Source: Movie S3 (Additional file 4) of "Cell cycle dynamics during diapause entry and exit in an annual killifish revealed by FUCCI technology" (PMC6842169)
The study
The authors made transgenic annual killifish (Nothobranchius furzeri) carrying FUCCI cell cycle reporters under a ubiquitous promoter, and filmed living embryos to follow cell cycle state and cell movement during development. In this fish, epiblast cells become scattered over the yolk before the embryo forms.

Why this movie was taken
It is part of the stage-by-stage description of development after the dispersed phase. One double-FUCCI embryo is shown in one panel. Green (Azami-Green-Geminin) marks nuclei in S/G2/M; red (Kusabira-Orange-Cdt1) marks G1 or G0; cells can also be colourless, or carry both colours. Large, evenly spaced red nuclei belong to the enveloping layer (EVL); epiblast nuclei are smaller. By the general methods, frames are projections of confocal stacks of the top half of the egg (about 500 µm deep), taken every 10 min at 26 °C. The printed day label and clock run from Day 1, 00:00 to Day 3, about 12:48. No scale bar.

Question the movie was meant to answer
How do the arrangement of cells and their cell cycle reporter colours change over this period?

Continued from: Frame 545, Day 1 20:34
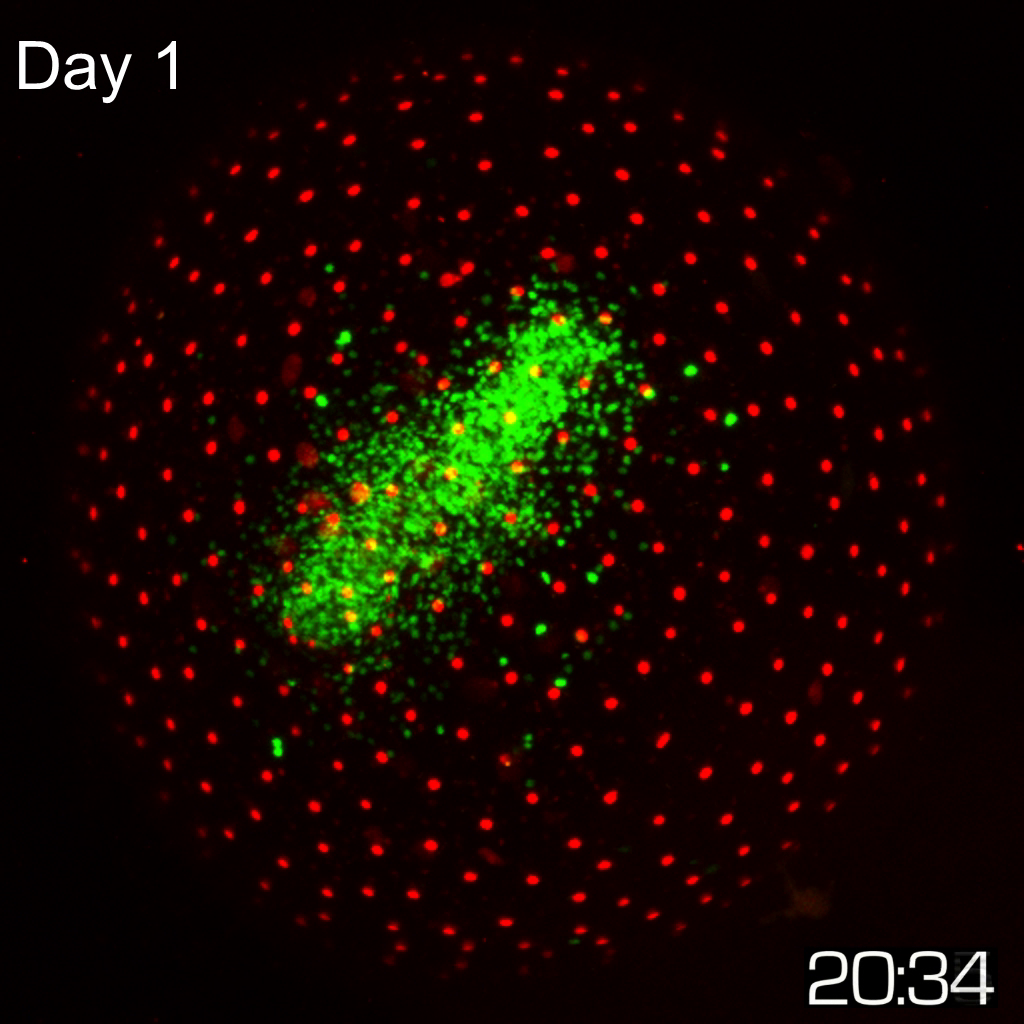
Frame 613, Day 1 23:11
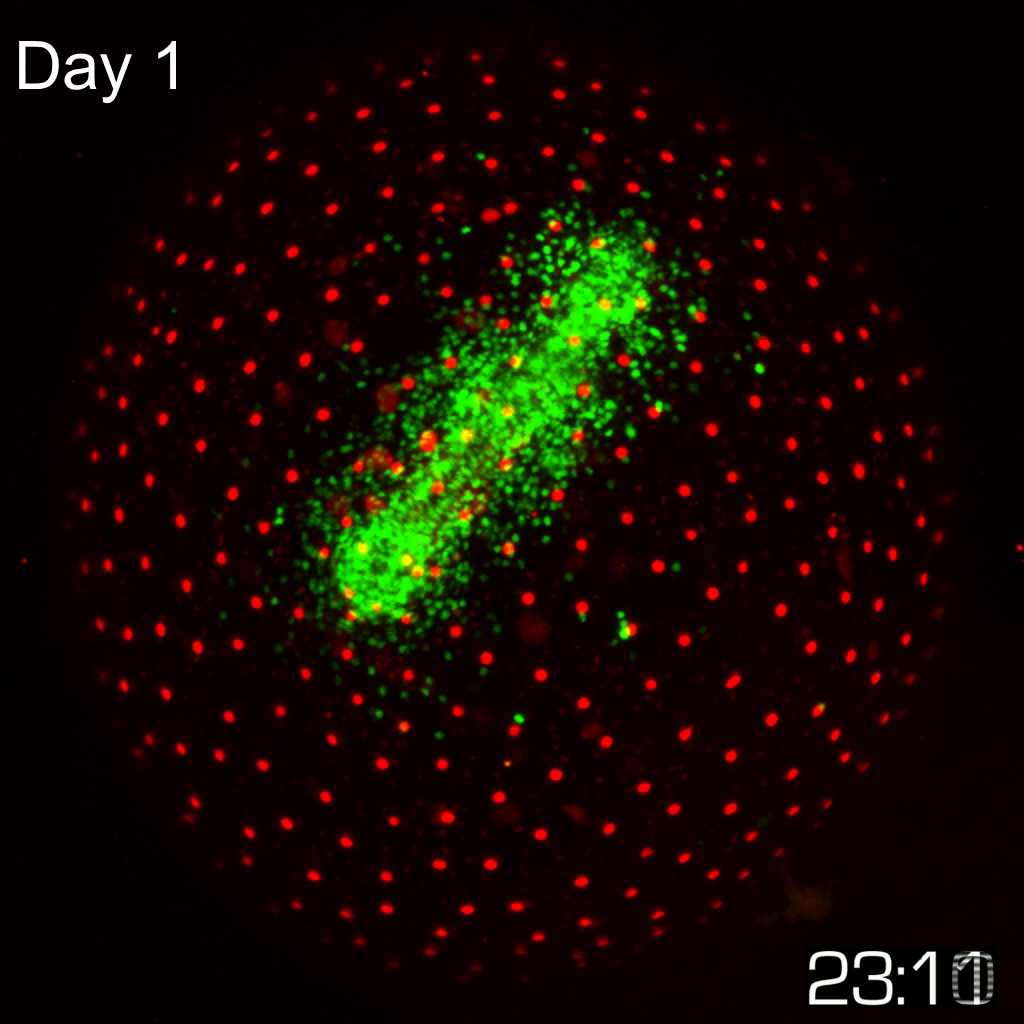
The epiblast is turning the loose half of its axis into a continuous midline with a compact, rounded end. Flanking cells draw in behind that end, while its once dim, finely crowded nuclei become a dense, Geminin-bright knob, clear by about 22:15. My impression that this end had less reporter was therefore temporary. Its slightly sparser centre by 23:11 might mark a tailbud with a forming Kupffer's vesicle, but polarity is still uncertain.

The axis lengthens by about an eighth while its middle narrows by about a tenth, so convergence and extension go together. Measured against the EVL, the knobbed end advances about two-thirds of a nuclear spacing and the other end hardly at all; the rest of the apparent turning is shared with the drifting EVL.

A first Cdt1-positive domain emerges inside the axis. Small nuclei along the midline just behind the knob brighten for Cdt1 from about 20:34 and are plain by 22:15, while the equally Geminin-bright knob stays almost free of it. These are probably axial mesoderm cells, perhaps future notochord, pausing in G1; large, probably yolk syncytial nuclei flank them.

Fewer bright Geminin-positive cells remain outside the axis. The pair on one flank dims after about 22:15, perhaps because Geminin was destroyed at mitosis, although death or a change in depth is possible. On the other flank bright cells come together until two touch, and one is lost by 23:11.

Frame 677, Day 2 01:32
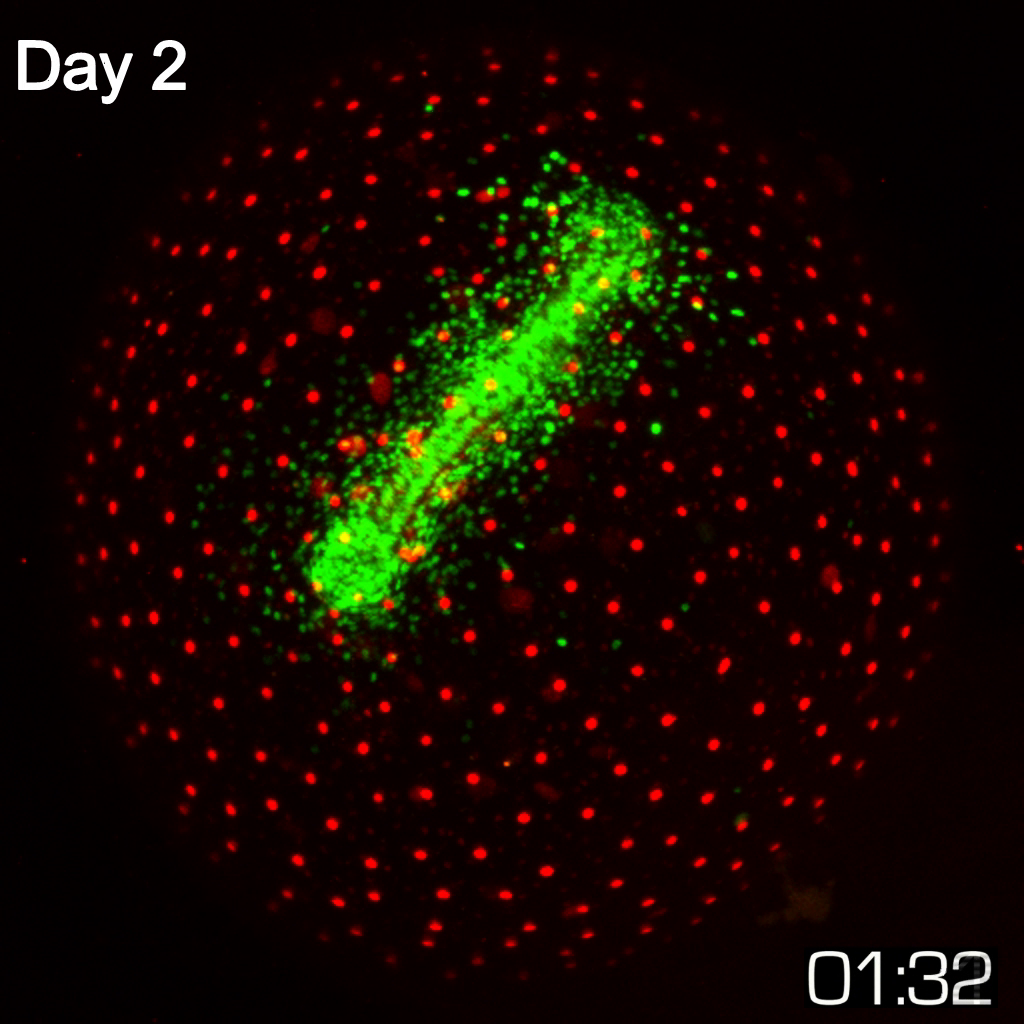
The epiblast axis is consolidating into one narrow, continuous midline rod, probably the neural keel with notochord below it. Geminin-positive cells in the loose middle stretch draw in first, joining both dense ends by about 00:44, and the rod sharpens further through 01:32. Relative to the drifting EVL, each end advances less than half a nuclear spacing while the rod narrows by about a fifth, so convergence and stacking at the midline outpace elongation.

The Cdt1-positive domain inside the knobbed half grows brighter and narrower with the rod. Its small nuclei lie in the sparse lines that part the Geminin-positive midline from looser tissue, ending just short of the knob, which remains almost Cdt1-free. This suggests that axial mesoderm is separating from its neighbours as its cells collect in G1. The large Cdt1-positive nuclei beside it are probably yolk syncytial.

The two ends are diverging: the knob stays compact, while the other end broadens and carries larger, scattered Geminin-positive cells. This favours tailbud at the knob and head opposite, but the knob's sparse centre, which I linked to Kupffer's vesicle, has mostly filled and no longer supports that. Most of the rod remains Geminin-positive.

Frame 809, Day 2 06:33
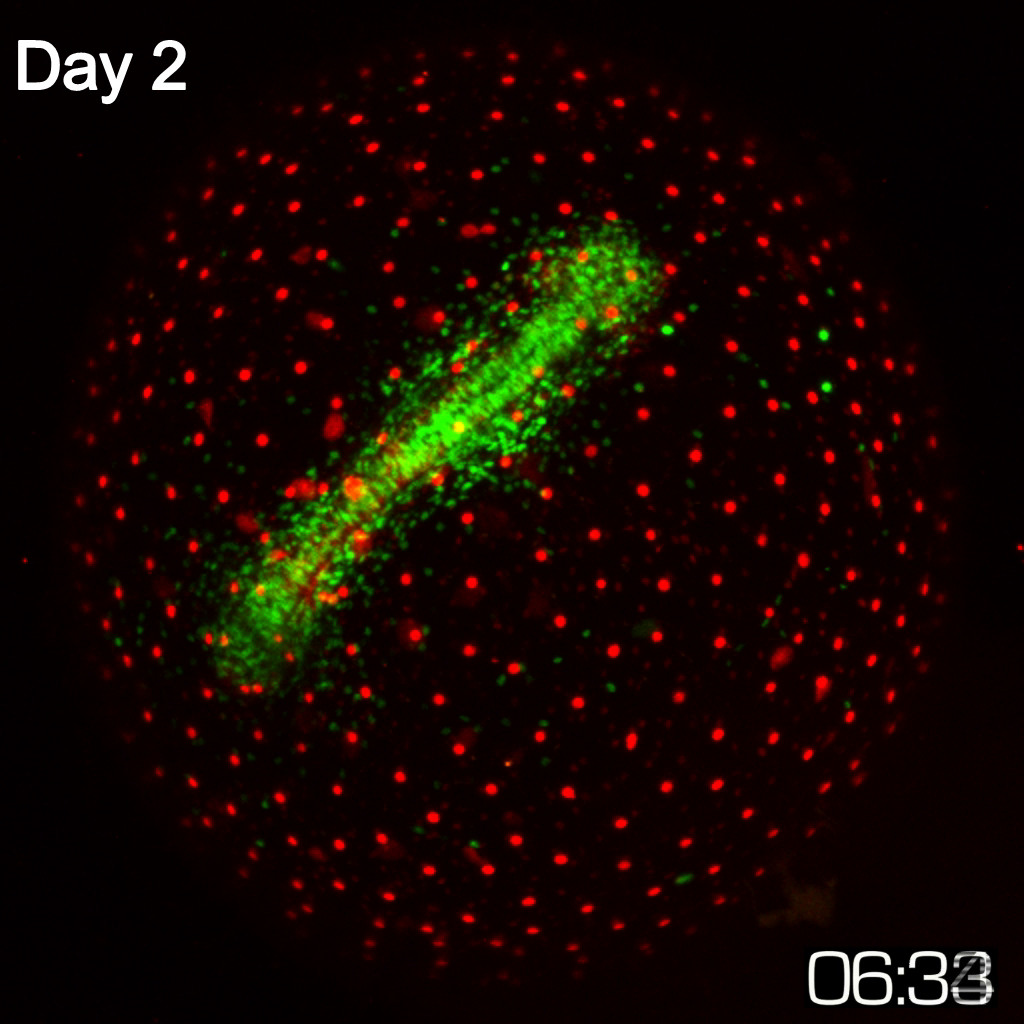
The axis keeps lengthening and slimming while the Cdt1-positive cells inside it sharpen into a midline streak. The rod's flanks draw in, and relative to the EVL both ends advance by similar, modest amounts, roughly half a nuclear spacing each. The knobbed end gives up its compact shape from about 03:15, tapering into a looser, Geminin-dimmer end. A tailbud would feed cells into a lengthening trunk this way, probably helped by cells wedging between neighbours.

The Cdt1-positive streak in the knobbed half is narrow and clear by about 04:02 and persists, still stopping short of the tip. This is probably notochord: in zebrafish carrying the same kind of reporters, newly formed notochord cells also arise in G1 from the tail end (PMC4256085), which would place the tail here.

Bright Geminin-positive cells around the presumed head stream outward over the yolk on both sides from about 02:20, some by two or more EVL spacings. Most then fade from view by 05:46, and two remain, still travelling. They behave as a migratory population leaving the embryo, whose fading could be Geminin loss after division or a move to greater depth. Geminin also weakens toward both ends of the axis, perhaps through more G1 cells, though greater depth could contribute.

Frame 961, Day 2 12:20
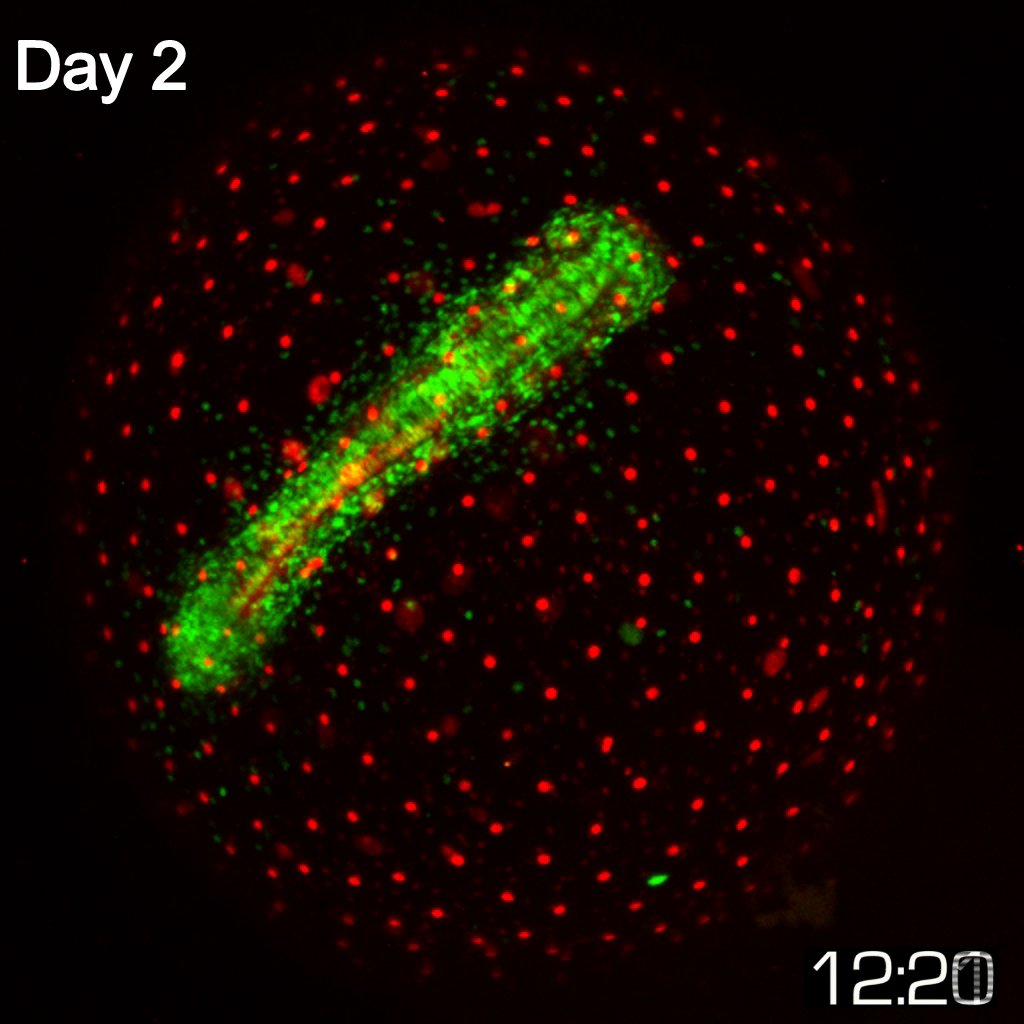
The embryo now separates growth from differentiation along its axis: the presumed tail keeps lengthening while a Cdt1-positive midline extends behind it. Relative to the drifting EVL, the tail tip advances about one nuclear spacing and the head end gains little. By about 10:25 the tail tip is again a compact, Geminin-bright knob, as expected of a cycling tailbud, so the loosening and dimming I described there were temporary.

The Cdt1-positive streak lengthens into a continuous line through the trunk, reaching further headward by 12:20 but stopping short of the knob. This strengthens the notochord reading, with cells probably settling into G1/G0 once they leave the tailbud. Its mixed-signal stretch is probably Geminin-positive neural tissue overlapping it.

At the head end, the slender rod broadens into a wide, Geminin-rich band, probably proliferating brain neuroepithelium. Flanking cells around mid-trunk spread until about 09:30, then draw in by 12:20, perhaps as paraxial mesoderm compacts; no clear somites are visible.

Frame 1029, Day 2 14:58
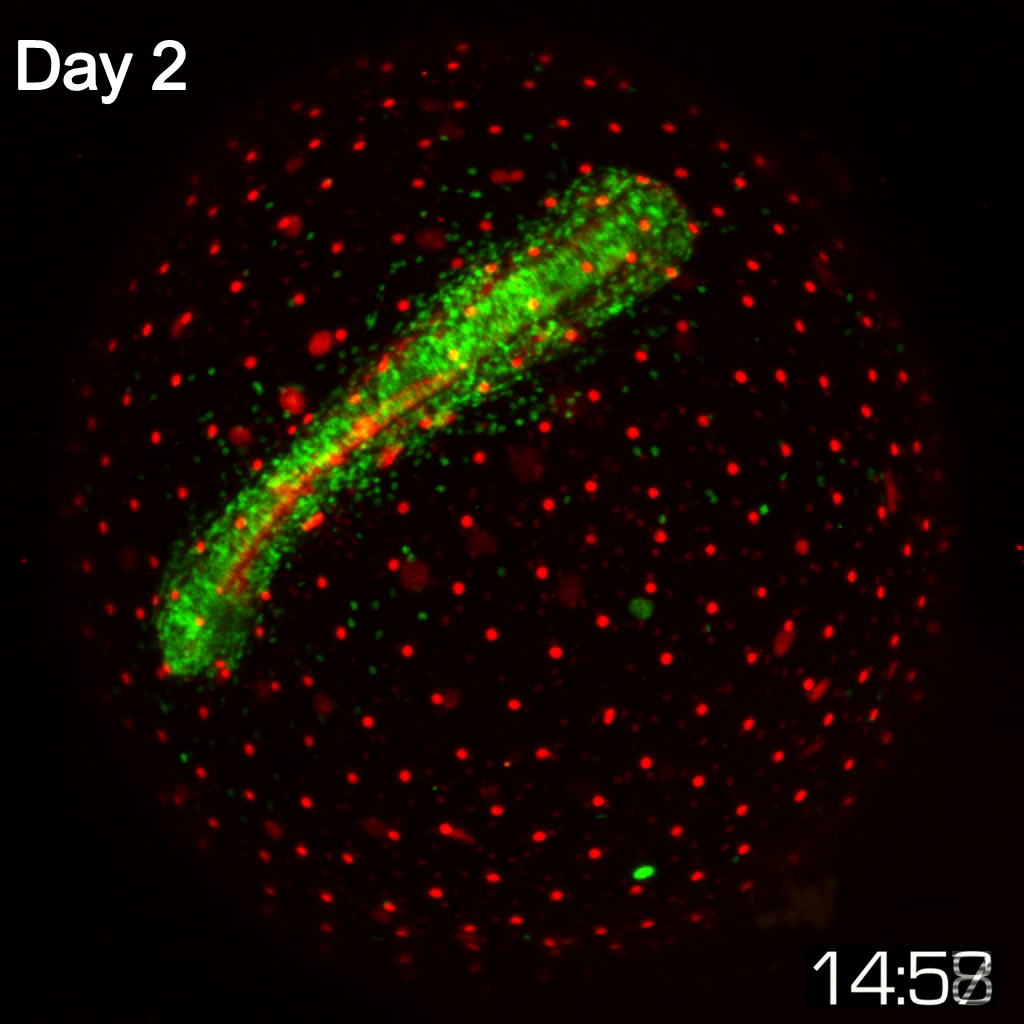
The embryo keeps its two-part programme going: the tailbud adds trunk while cells of the midline behind it collect in G1 or G0. Relative to the drifting EVL, the tail tip advances about half a nuclear spacing and the head end less, at about the same pace as before. The Cdt1-positive line sharpens and its tailward end follows the tip, while its headward end hardly moves past the nearby EVL nuclei. This fits cells entering notochord behind the tailbud and pausing in G1, although tissue stretching could also lengthen the line.

From about 14:00 the tailbud becomes uneven, with a compact Geminin-bright side and a dimmer side. The dimmer cells may hold less reporter or lie deeper; this is too weak to revive the Kupffer's vesicle reading.

The anterior band stays Geminin-rich and its sides become smoother. Fine cross-striping there probably reflects elongated neuroepithelial nuclei. Cells remain loose along mid-trunk, and still show no clear somites.

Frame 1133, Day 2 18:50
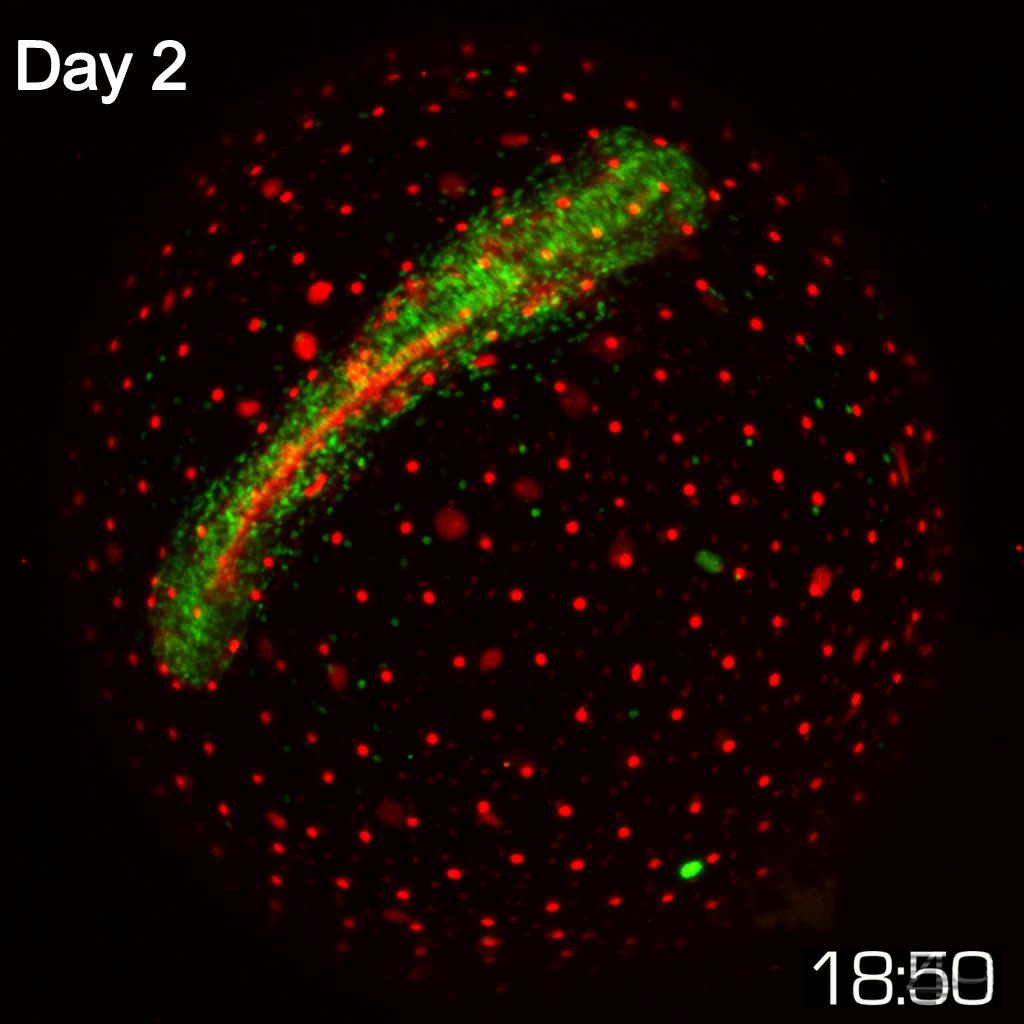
The embryo moves from building length toward differentiation: Cdt1 reporter intensifies along the midline while Geminin reporter weakens through much of the axis. The presumed notochord line becomes brighter and more continuous, still stopping short of the tailbud, as expected if cells collect in G1 or G0 behind it. In nearly four hours the tail tip advances less than half a nuclear spacing past its EVL neighbours and the head end still less, so elongation has slowed to about half its earlier pace without stopping.

Cdt1-positive patches also strengthen beside the midline, first at mid-trunk, then from about 16:55 flanking the rear of the presumed brain. Some paraxial or head mesoderm cells are probably entering G1, although yolk syncytial nuclei overlap here and no repeated somite blocks are visible.

The tailbud's bright side fades, clearly by 17:34, so the unevenness I described was temporary. Geminin loss there and in the presumed brain suggests more time in G1, but greater depth could contribute; an isolated cell on the yolk stays bright, arguing against uniform bleaching. Cross-striping persists in the brain, consistent with elongated neuroepithelial nuclei, many still cycling.

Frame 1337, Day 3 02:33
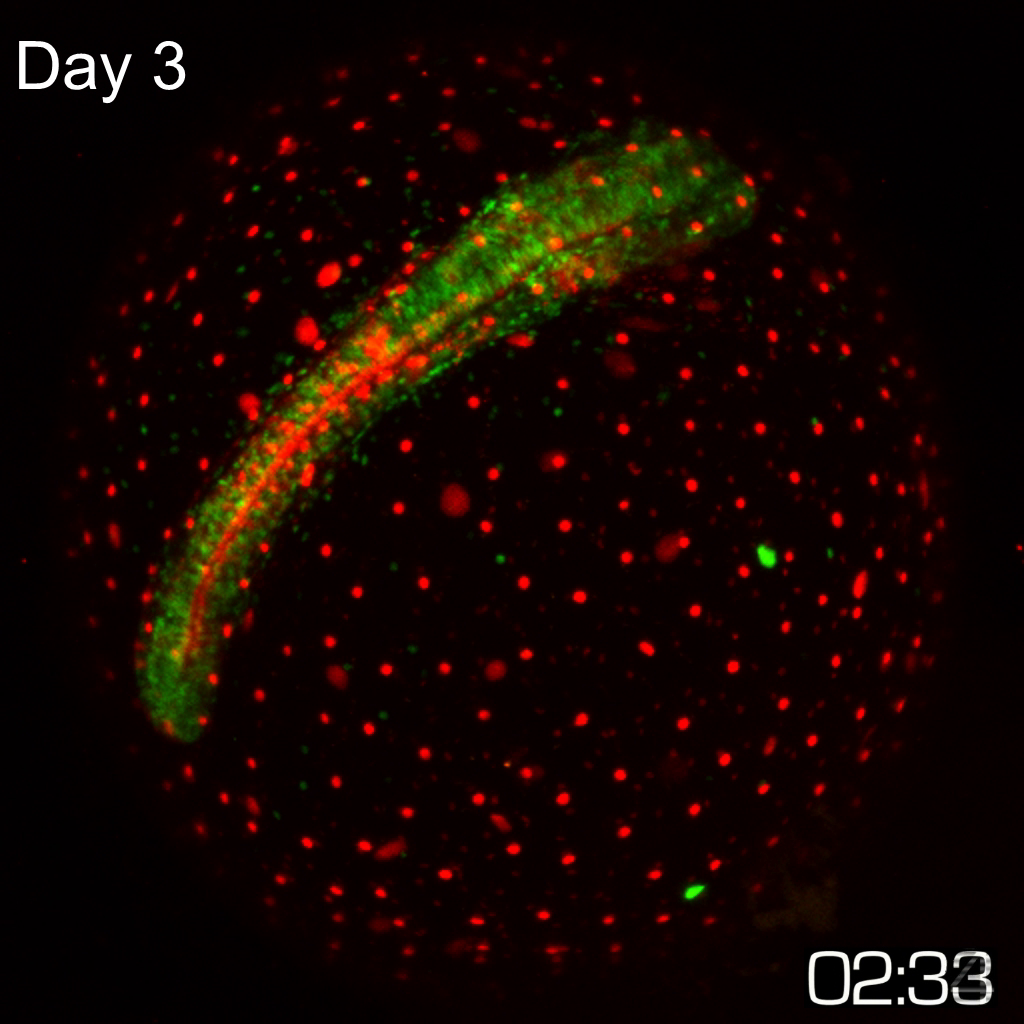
The embryo begins to show its segments as the Cdt1-positive state spreads from the midline into flanking tissue. Cdt1-positive nuclei multiply on both sides of the presumed notochord, clearly by about 22:42, first at mid-trunk. They gather into small clusters repeated at regular intervals of about half an EVL spacing, recognisable by about 00:40 and forming a series of roughly ten pairs by 02:33, mixed with Geminin-positive neighbours. These are probably somites, with some paraxial cells in each segment entering G1 as they start to differentiate, perhaps as muscle.

Elongation resumes. The trunk narrows, and measured against EVL nuclei on either side its tail tip advances nearly two nuclear spacings. Several EVL nuclei directly over the tail move tailward with it, so the growing tail probably drags the cover locally. The Cdt1-positive line advances further, closing on a tailbud that stays Geminin-rich.

In the presumed brain, a fine Cdt1-positive line appears by about 01:17 within smoother, striped neuroepithelium. It may be ventral midline tissue, and its off-centre position could mean the head is tilted.

A dim, isolated cell on the yolk brightens for Geminin by about 22:42 while migrating past EVL nuclei. It has probably progressed into S/G2, though shallower depth could contribute.

